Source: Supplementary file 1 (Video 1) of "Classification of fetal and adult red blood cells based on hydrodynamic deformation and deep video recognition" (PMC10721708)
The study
The authors film adult (blood donor) and fetal (umbilical cord) red blood cells flowing through a narrow constriction in an injection-moulded chip, and test whether a neural network that uses video can tell the two types apart.

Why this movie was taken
It is an example of the single-cell clips given to the network. Videos 1 and 2 show one adult and one fetal cell; by order this is probably the adult one, but the file is not labelled. Bright-field, grey scale, no stain or fluorescent marker; 100x oil objective. Diluted whole blood is driven by pressure (6 mbar) through a channel 10 µm deep, 50 µm wide, with constrictions down to 5 µm. The original recording was at 500 frames per second; the playback timing and scale of this file are not stated. Each frame is a 50 x 50 pixel crop re-centred on the tracked cell, so the cell's travel along the channel is largely removed. Black areas can be zero-padding added to keep the frame size constant.

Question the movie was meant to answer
Does the cell's outline change during its passage through the channel, and if so, when and how?

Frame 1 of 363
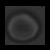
A human red blood cell is a membrane bag of concentrated haemoglobin with no nucleus or internal organelles, so its shape depends on its membrane, the cytoplasm and the forces around it. Beneath the lipid bilayer, a spectrin network anchored to membrane proteins resists shear and springs back, while the bilayer resists changes in area. The resting biconcave disc has more membrane than its volume needs, which is what lets red cells fold and elongate through capillaries narrower than themselves. The chip's 5 µm constrictions probe that reserve: a typical adult disc is about 7–8 µm across, and fetal cells are generally larger. Squeezing and recovery should therefore reflect size, surface-to-volume ratio, membrane elasticity and haemoglobin viscosity.

This cell is currently little deformed and lies roughly face-on. Its outline is a broad, closed disc, slightly longer on one axis and bluntly angular on one side, and a brighter ring surrounds a dimmer centre. That fits a thick rim around a central dimple, although in unstained bright-field the ring's brightness also depends on focus. No channel wall presses on the cell in this crop, so it is probably in a wide stretch. The slight asymmetry could come from gentle flow shear, a small tilt or the cell's own resting shape.

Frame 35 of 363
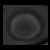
The cell is being carried into the funnel leading to a constriction, but it has not been squeezed yet. A small speck, probably stuck to the chip, slips back past the cell from ahead of it to behind it, and a sloping wall comes into view ahead on one side, so the cell's leading side is the bluntly angular one. The speck passes about half again as fast by the end, which suggests the cell is accelerating: the same volume of fluid must pass through a narrowing cross-section, so it speeds up. The cell also drifts away from the visible wall, as expected if it follows streamlines converging on the opening.

A fluid gap still separates membrane and wall, so only fluid stresses act on the cell. These stretch it along the flow because its front moves faster than its rear. The disc and dimmer centre persist, and any narrowing across the flow is slight, close to frame-to-frame variation. The spectrin network is probably only weakly strained.

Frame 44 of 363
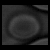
The cell has reached the mouth of the constriction and is beginning to lengthen into an ellipse. The second wall has come into view opposite the first, and both curve toward a throat ahead that looks little wider than the cell. Over these frames the cell narrows across the flow by roughly 5% and lengthens slightly along it. Each step is near measurement error, but the narrowing builds up gradually, and by the end the angular leading side has become a smoother, rounded nose.

The spectrin network is probably shearing in its own plane, stretching along the flow and shortening across it, which needs almost no change in membrane area or volume. The persisting dim centre gives no sign of folding. Faster flow toward the throat would pull on the cell's front, while fluid squeezed between membrane and walls presses on its flanks. The cell's dark edge now merges with that of the first wall, so the gap there is thin, but blur hides whether they touch.

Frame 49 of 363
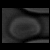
The cell is now fitting its front into the throat, and its deformation has become uneven: the leading half is tapering while the rear, still in the funnel, stays broad. One leading flank straightens gradually until it runs parallel to the neighbouring wall, and the opposite flank flattens in the last frames, turning the ellipse into a lopsided egg. This pattern points to confinement at the front, either by direct contact or through a thin, pressurised film of plasma and diluent; the merged dark edges cannot separate the two. The lopsidedness suggests that the cell entered slightly off-centre.

The front half narrows clearly, but the cell's greatest width falls by only about one pixel and its length hardly changes. The spectrin network is therefore probably strained most at the front. The dim centre is drawn out along the flow and grows fainter, so the dimple is probably being stretched, although tilt or slight thickening into the 10 µm depth would look similar. No fold is visible.

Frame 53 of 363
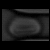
The constriction is now squeezing the whole cell, because the broad rear is being drawn between the walls behind the already tapered front. Over these four frames the cell advances by roughly a third of its length, and its greatest width falls steadily by about 15%, mostly through loss of the rear bulge. Both flanks now run more nearly along the walls, and the egg becomes a blunt, elongated capsule.

The cell's length barely changes, so its face-on area shrinks. Red cell membrane can barely change its area and volume cannot leave this fast, so the cell is probably thickening into the channel's depth, tilting or folding rather than simply stretching along the flow. Supporting this, the dim centre splits into two streaks along the flow with a lighter band between them. The band strengthens gradually, which suggests that the dimple is buckling into a lengthwise fold, although tilt or defocus could give similar bands. Blur still hides any wall contact.

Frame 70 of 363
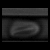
The whole cell is now inside the straight throat, yet its shape keeps changing after the walls stop converging, so it is still adjusting to confinement and confined flow. The funnel corner passes behind it early on, and the walls then slip past at an even speed. Its outline narrows more slowly than during entry, by roughly 10%, with the front losing most, and its length drops by about 5%, so the face-on area shrinks by some 15%. With no lengthening to offset that loss, stretching along the flow alone is not enough, and folding, tilt or thickening into the depth remain likely.

The light band within the cell sharpens into a slanting ridge from one rear corner toward the nose, with a dim streak on each side. Its steady growth strengthens the case for a lengthwise crease in the dimple, though tilt or focus could contribute. The rear becomes oblique and pointed on one side while the nose stays round, resembling the asymmetric "slipper" red cells adopt in other confined channels (PMC10994673). Unequal shear on the flanks, perhaps set up by the off-centre entry, probably favours it. Membrane circulation cannot be seen.

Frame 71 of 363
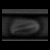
The cell keeps its creased, slipper-like shape over this single frame, with no measurable further squeezing. Its rounded nose, oblique pointed rear, length and width all match the previous frame within measurement error. The cell and the wall beside the broad flank shift together, which is re-centring of the crop rather than the cell drifting sideways, and the gap to the opposite wall hardly changes.

The slanting ridge and its two flanking dim streaks keep their place within the cell, so they are unlikely to be flicker, although a steady tilt could still produce them. One frame, about 2 ms at the recording rate, is far too short to show whether confinement, flow stresses and the membrane's elastic resistance have come into balance, or to reveal slow membrane circulation.

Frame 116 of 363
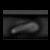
The cell is changing from a creased capsule into what looks like a slim, slanted club. It is probably rolling about its long axis to stand edge-on in the channel, folding further, or both. The walls stay parallel and no closer, and the cell shortens by only about 5%, yet its bright body narrows to a thin rear shaft and a broader, rounded nose, covering less than a third of the original face-on area. Most of this happens by about frame 93: the former ridge thickens into the main body while both flanks fade. Refinement is slower afterwards.

Rolling would turn the disc's broad face into the 10 µm depth, where there is more room, with little extra membrane strain. The bright rear tip and wide nose could then be thick rim seen edge-on, although folding or defocus could look similar. The faint band beside one flank is what remains of the capsule's broad flank, fading in place, so it is probably the far margin of a thin part of the cell; the club would then be only the thickest part and the true outline broader. The other cell filmed in this study, at a different focus, also shows a thin, faintly edged sheet beside its bright thick part. A diffraction fringe remains possible. The persistent tilt and head-to-tail asymmetry still resemble a slipper.

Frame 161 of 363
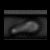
The cell is still slowly remodelling inside the straight throat, becoming more front-heavy as its nose swells and a neck forms behind it. The nose broadens by roughly 10%, while the flank beside the faint band sinks from nearly straight to concave just behind it. The opposite hollow becomes shallower and the rear shaft keeps nearly the same thickness, so the nose grows and leans toward the faint-band side rather than the whole rear shrinking. These changes build up gradually, while overall length, tilt and wall spacing stay nearly constant, so new narrowing of the channel is not driving them.

A disc simply rolling edge-on should slim along its whole length, so this uneven change weakens pure rolling and favours a twist or uneven fold, with the front turned more face-on than the rear. The nose's dim centre inside a brighter rim fits that, although some haemoglobin-rich cytoplasm may also be shifting forward. The faint band beside the shaft dims, perhaps as a thin part of the cell folds in or leaves focus. Flow stresses probably still outweigh elastic recovery, since the disc shape is not returning.

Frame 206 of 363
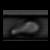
The cell is still settling inside the throat, but its remodelling has slowed almost to a stop and is now confined mainly to the neck. The hollow beside the faint band deepens only slightly, the nose gains a steeper shoulder there, and the shaft thins a little where it joins. Nose width, overall length, tilt and wall spacing barely change, so the earlier swelling of the nose has stalled.

The band fades further as this flank hollows, which suggests that it belongs to the cell, probably a thin membrane sheet folding in or turning edge-on, although a weakening diffraction fringe remains possible. If every original frame was kept, this interval lasts about 0.09 s, close to the lower end of the 0.1–0.3 s shape-relaxation times measured for red cells (PMC7303906). Slow creep toward a steady, twisted slipper is therefore plausible. The bright rear tip and shoulder hold their places, giving no sign of tumbling; circulation of a uniform membrane would remain invisible.

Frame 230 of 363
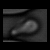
The cell is leaving the throat, and its front begins to spread as soon as the walls open. It holds its club shape until about frame 218, supporting a near-steady, twisted slipper. Both walls then curve away ahead of it, and most of the change follows between about frames 224 and 230: measured across the cell's own axis, the nose becomes rounder and roughly 10% broader, and the cell shortens by a few per cent. Over the same frames the cell begins to turn, its tilt steepening by about 5°. The rear tip, still between the ends of the walls, stays narrow.

Fluid slows as the channel widens, and the walls indeed slip past more slowly by frame 230, so the front is probably slowed ahead of the rear, compressing the cell along the flow and spreading it sideways. In a similar chip, red cells were likewise stretched across the flow on leaving a 5 µm constriction (PMC7303906). Stored spectrin and bending strain would push the same way, so this is not yet pure elastic recovery. The hollow flank straightens slightly and the nose's dim centre tightens into a spot, perhaps a dimple turning more face-on, though focus could contribute. The faint band reappears more clearly, so the thin part of the cell it seems to mark had not folded away for good; a diffraction fringe also fits.

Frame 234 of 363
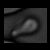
The cell is now turning away from the flow axis as it moves out between the diverging walls, with little recovery of its disc shape. Over four frames the line from rear tip to nose steepens steadily by roughly 6°, about the fastest turning so far: the nose swings toward the wall opening beside it and the tail toward the opposite wall. The cell spans less along the flow and more across it, yet its own length and the distance from rear tip to nose hardly change. Rotation therefore accounts for most of this, with only a little further broadening of the nose across its own axis.

Fluid that slows along the channel and spreads sideways would turn a tilted body this way. The narrow shaft and bright tip persist, so stored membrane strain has not yet visibly pulled the rear open; membrane and cytoplasmic viscosity probably delay it. The faint band stays beside the same flank as the walls recede, which fits a thin part of the cell, or the cell's own diffraction halo, better than an effect of the nearby wall.

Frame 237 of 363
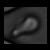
The cell keeps turning away from the flow axis as it leaves the throat, but has not visibly begun to regain its disc shape. The line from rear tip to nose steepens by another 3–4°, about 1° in each frame, while the cell's own length and nose width stay constant. Its shortening along the flow is therefore mainly rotation, not elastic rounding. The wall behind the tail curves away, so fluid spreading into the widening channel can keep turning the tilted body.

If every original frame was kept, this interval is only about 6 ms, far shorter than the 0.1–0.3 s relaxation times reported for red cells. The persistent shaft, bright tip and broad nose are thus what viscous membrane and cytoplasm would predict, with spectrin and bending strain probably still stored.

The faint band stays beside the flank as the wall recedes, so it belongs to the cell, as a thin margin or as its own diffraction halo.

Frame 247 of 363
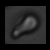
The cell has moved clear of the visible walls but still carries the throat's shape, and its turning is slowing down. The line from rear tip to nose steepens by about 6–7° in all, the first three frames turning faster than the seven that follow. A tilted, elongated body in spreading flow should turn faster as it nears 45°, so the slowdown suggests that velocity gradients are fading as the channel widens, rather than the cell's alignment limiting it.

The cell's length stays almost constant, and the shaft, rear tip and broad nose persist. The shaft may be slightly fuller and the dim centre slightly broader, but both are close to flicker and focus changes. Wall confinement is therefore no longer needed to hold this shape. If every frame was kept, only about 20 ms have passed, so viscous delay still explains it, with recovery driven mainly by spectrin and bending elasticity yet to show.

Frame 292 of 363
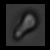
The cell keeps turning in open fluid while its outline slowly reshapes, but it still has not recovered its disc shape. The line from rear tip to nose steepens by about 13° over these 45 frames, roughly half the pace of the preceding frames or less, so the velocity gradient acting on the cell has weakened but not vanished.

The round nose gradually becomes an oval that tapers more toward its far end, its downstream flank straightens, and the hollow beside the faint band becomes shallower. The rear shaft fills out slightly, by perhaps 10–30%, while the nose narrows a little and the tip-to-nose distance shrinks by about 5%; the rear tip remains bright. This could be early relaxation or a change of tilt, since total bright area does not grow. The dark halo stays fainter, and faintly edged, on the flank where the band lay, even though no wall is near, which supports a thin part of the cell there.

If every frame was kept, about 0.12 s has passed since the front left the throat, near the short end of the 0.1–0.3 s relaxation times reported for red cells (PMC7303906). Viscous delay could therefore still explain much of the club. A folded or twisted disc seen partly edge-on is the other likely explanation, since elastic recovery alone need not turn it face-on.

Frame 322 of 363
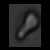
The cell turns only slowly now and still keeps its club shape, so the flow around it has probably become nearly uniform. The line from rear tip to nose, now about 50° to the channel, steepens by roughly 3–4° over these 30 frames, well under half the pace of the previous interval. A spreading flow turns a body near this angle fastest, so the slowdown points to fading velocity gradients rather than to alignment.

The bright rear tip, narrow shaft and broad nose hold, and the slight filling of the shaft seen earlier falls back rather than growing into recovery. The dim centre sharpens and fades without a lasting trend, as focus changes would produce.

If every frame was kept, roughly 0.19 s has passed since the front left the throat, within the 0.1–0.3 s range reported for red cell relaxation. A fast-relaxing cell should have lost most of its strain by now, a slow one only about half, so slow membrane recovery and a folded or twisted disc seen partly edge-on both remain possible. The crop now cuts close to the nose, probably because the cell is nearing the camera's edge, so full recovery may go unrecorded.

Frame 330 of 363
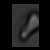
The cell is being carried along at a steady speed with little further turning and no rounding up, which fits a nearly uniform flow past the constriction. The rear tip closes on the downstream edge of the recorded field by about a fifth of a cell length in eight frames, in even steps, so there is no sign of the cell slowing or accelerating. This is several times slower than its passage through the throat, as expected for the same flow spread over a wider channel. The line from rear tip to upper nose keeps its angle while it can be judged, and the slim shaft and bright tip hold, extending the slowing of the turn.

By frame 329 the front of the nose passes out of the recorded field, so its apparent narrowing is truncation and not a new squeeze. If the trailing flank straightens at all, the change is too small to be sure of.

If every frame was kept, about 0.2 s has passed since the front left the throat. The persisting club fits a folded or twisted disc seen partly edge-on, or slow membrane recovery. Any later reshaping of the nose will be unreadable, leaving only the rear to judge by.

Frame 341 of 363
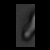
The cell is drifting out of the recorded field at a nearly unchanged speed, and its rear, the only part still readable, shows no sign of rounding up. The rear tip closes on the downstream edge by about a quarter of a cell length in eleven frames, in even steps close to the previous pace, so flow past the constriction still looks steady. The slim shaft, bright tip and trailing flank keep their shape and slope. The apparent thinning of the cell is its front passing out of view, and the bright line along the cut is an image-scaling artefact, not thick rim.

If every frame was kept, about 0.22 s has passed since the front left the throat. A rear relaxing within 0.1 s should have broadened noticeably by now, but relaxation times of up to about 0.3 s have been measured in healthy red cells (PMC7303906), so slow recovery cannot be ruled out. A folded or twisted disc seen partly edge-on is an equally good guess, and reshaping of the nose can no longer be judged.

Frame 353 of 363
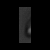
The cell is leaving the recorded field with its throat-moulded rear still unrecovered. The whole rear end closes on the downstream edge by rather more than a quarter of a cell length in twelve frames, in even steps at the earlier pace, so the flow still carries it steadily. Until about frame 349 the rear tip stays compact and bright, and the shaft keeps its slope. After that the field edge cuts through the tip itself, so the final shrinkage is not rounding or collapse.

If every frame was kept, the rear could be judged until about 0.24 s after the front left the throat, and the nose until only about 0.2 s. A shape held that long fits a folded or twisted disc seen partly edge-on, or membrane recovery toward the slow end of the reported 0.1–0.3 s. The outline therefore changed mainly on entering and within the throat, then by a modest spreading of the nose at the exit, by rotation and by limited reshaping outside it. Full elastic recovery was never recorded, so this clip cannot give the cell's recovery time.

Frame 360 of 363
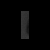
The cell has now all but left the recorded field, still carried at a nearly steady pace, and nothing here shows a change in its shape. Its bright rear tip narrows to a sliver and disappears beyond the downstream edge by about frame 358, leaving only the curved dark margin behind it. The margin's trailing edge advances by roughly a sixth of a cell length in seven frames, close to the earlier pace, so this loss is truncation, not shrinkage, lysis or haemoglobin leaking out. The margin probably combines the blurred membrane edge with its diffraction halo, so its fading says nothing about spectrin or bending recovery.

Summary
A red cell passes a constriction by spending spare membrane: spectrin shears and the bilayer bends, while area and volume stay nearly constant. Assuming every 500 frames/s image was kept, this cell began as a roughly face-on disc (frame 1). From frame 44 (about 0.09 s) it narrowed, front first, as the walls converged, and by frame 70 (0.14 s) it was an asymmetric capsule with a slanting ridge and about two thirds of its original face-on area. Inside the parallel-walled throat it kept changing, and by about frame 116 (0.23 s) its bright body was a club covering less than a third of that area. Nose swelling and neck hollowing followed, almost stopping by frame 206 (0.41 s). This was probably a mixture of rolling, folding and twisting driven by confined flow. Its front left the throat at frames 226–230 (about 0.45 s), the nose broadening by 10–15% across the cell's own axis. The cell then turned to about 50° by frame 322 (0.64 s), fastest near the exit and ever more slowly afterwards, probably because the flow stopped spreading. It left the field from frame 329 without regaining its disc outline.

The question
Yes, the outline changes, and the movie shows this clearly. It narrows and becomes egg-shaped, then capsule-like, on entry (frames 44–70), turns into a slanted club within the throat (71–116), and is refined more slowly to frame 206. At the exit the nose rounds and broadens (about 224–234), and much of what follows is rotation, with limited reshaping of nose and shaft by frame 292. How the change happens is only partly answered, because one view cannot separate membrane deformation from rolling edge-on. A faint band beside the club, left where the capsule's flank had been, suggests that the club is only the thickest part of the cell and the true outline is broader. Recovery is not answered: the nose is cut off from frame 329 and the rear from about 349. One unlabelled cell cannot distinguish adult from fetal.

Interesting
1. The club persists for at least 0.2 s after exit, which falls within the 0.1–0.3 s relaxation times measured for healthy red cells (PMC7303906). It could be a partly edge-on, folded or twisted disc, with the bright tip as rim and the shaft as dimple, or a cell still recovering; the timing alone cannot choose. In a similar chip, cells returned after exit to a flow-held slipper rather than a disc (PMC7303906), but this cell was a disc upstream, so flow alone is a weaker explanation. Imaging in three dimensions, or following cells further downstream, would test it.

2. Much of the remodelling occurs between parallel walls, so shape depends on time in confined flow as well as on width. I am fairly confident of the timing, less of the cause. Varying throat length and pressure, and tracking membrane-bound beads to detect circulation, would separate rolling, creep and circulation.

3. The slightly off-centre, lopsided entry precedes a lasting head-to-tail asymmetry, so entry position may select the slipper-like form. This is a guess from one cell, though initial shape and position are reported to influence slipper formation in other confined channels (PMC10994673). Steering many cells to centred or off-centre entry, and comparing normal with chemically stiffened cells, would test it.

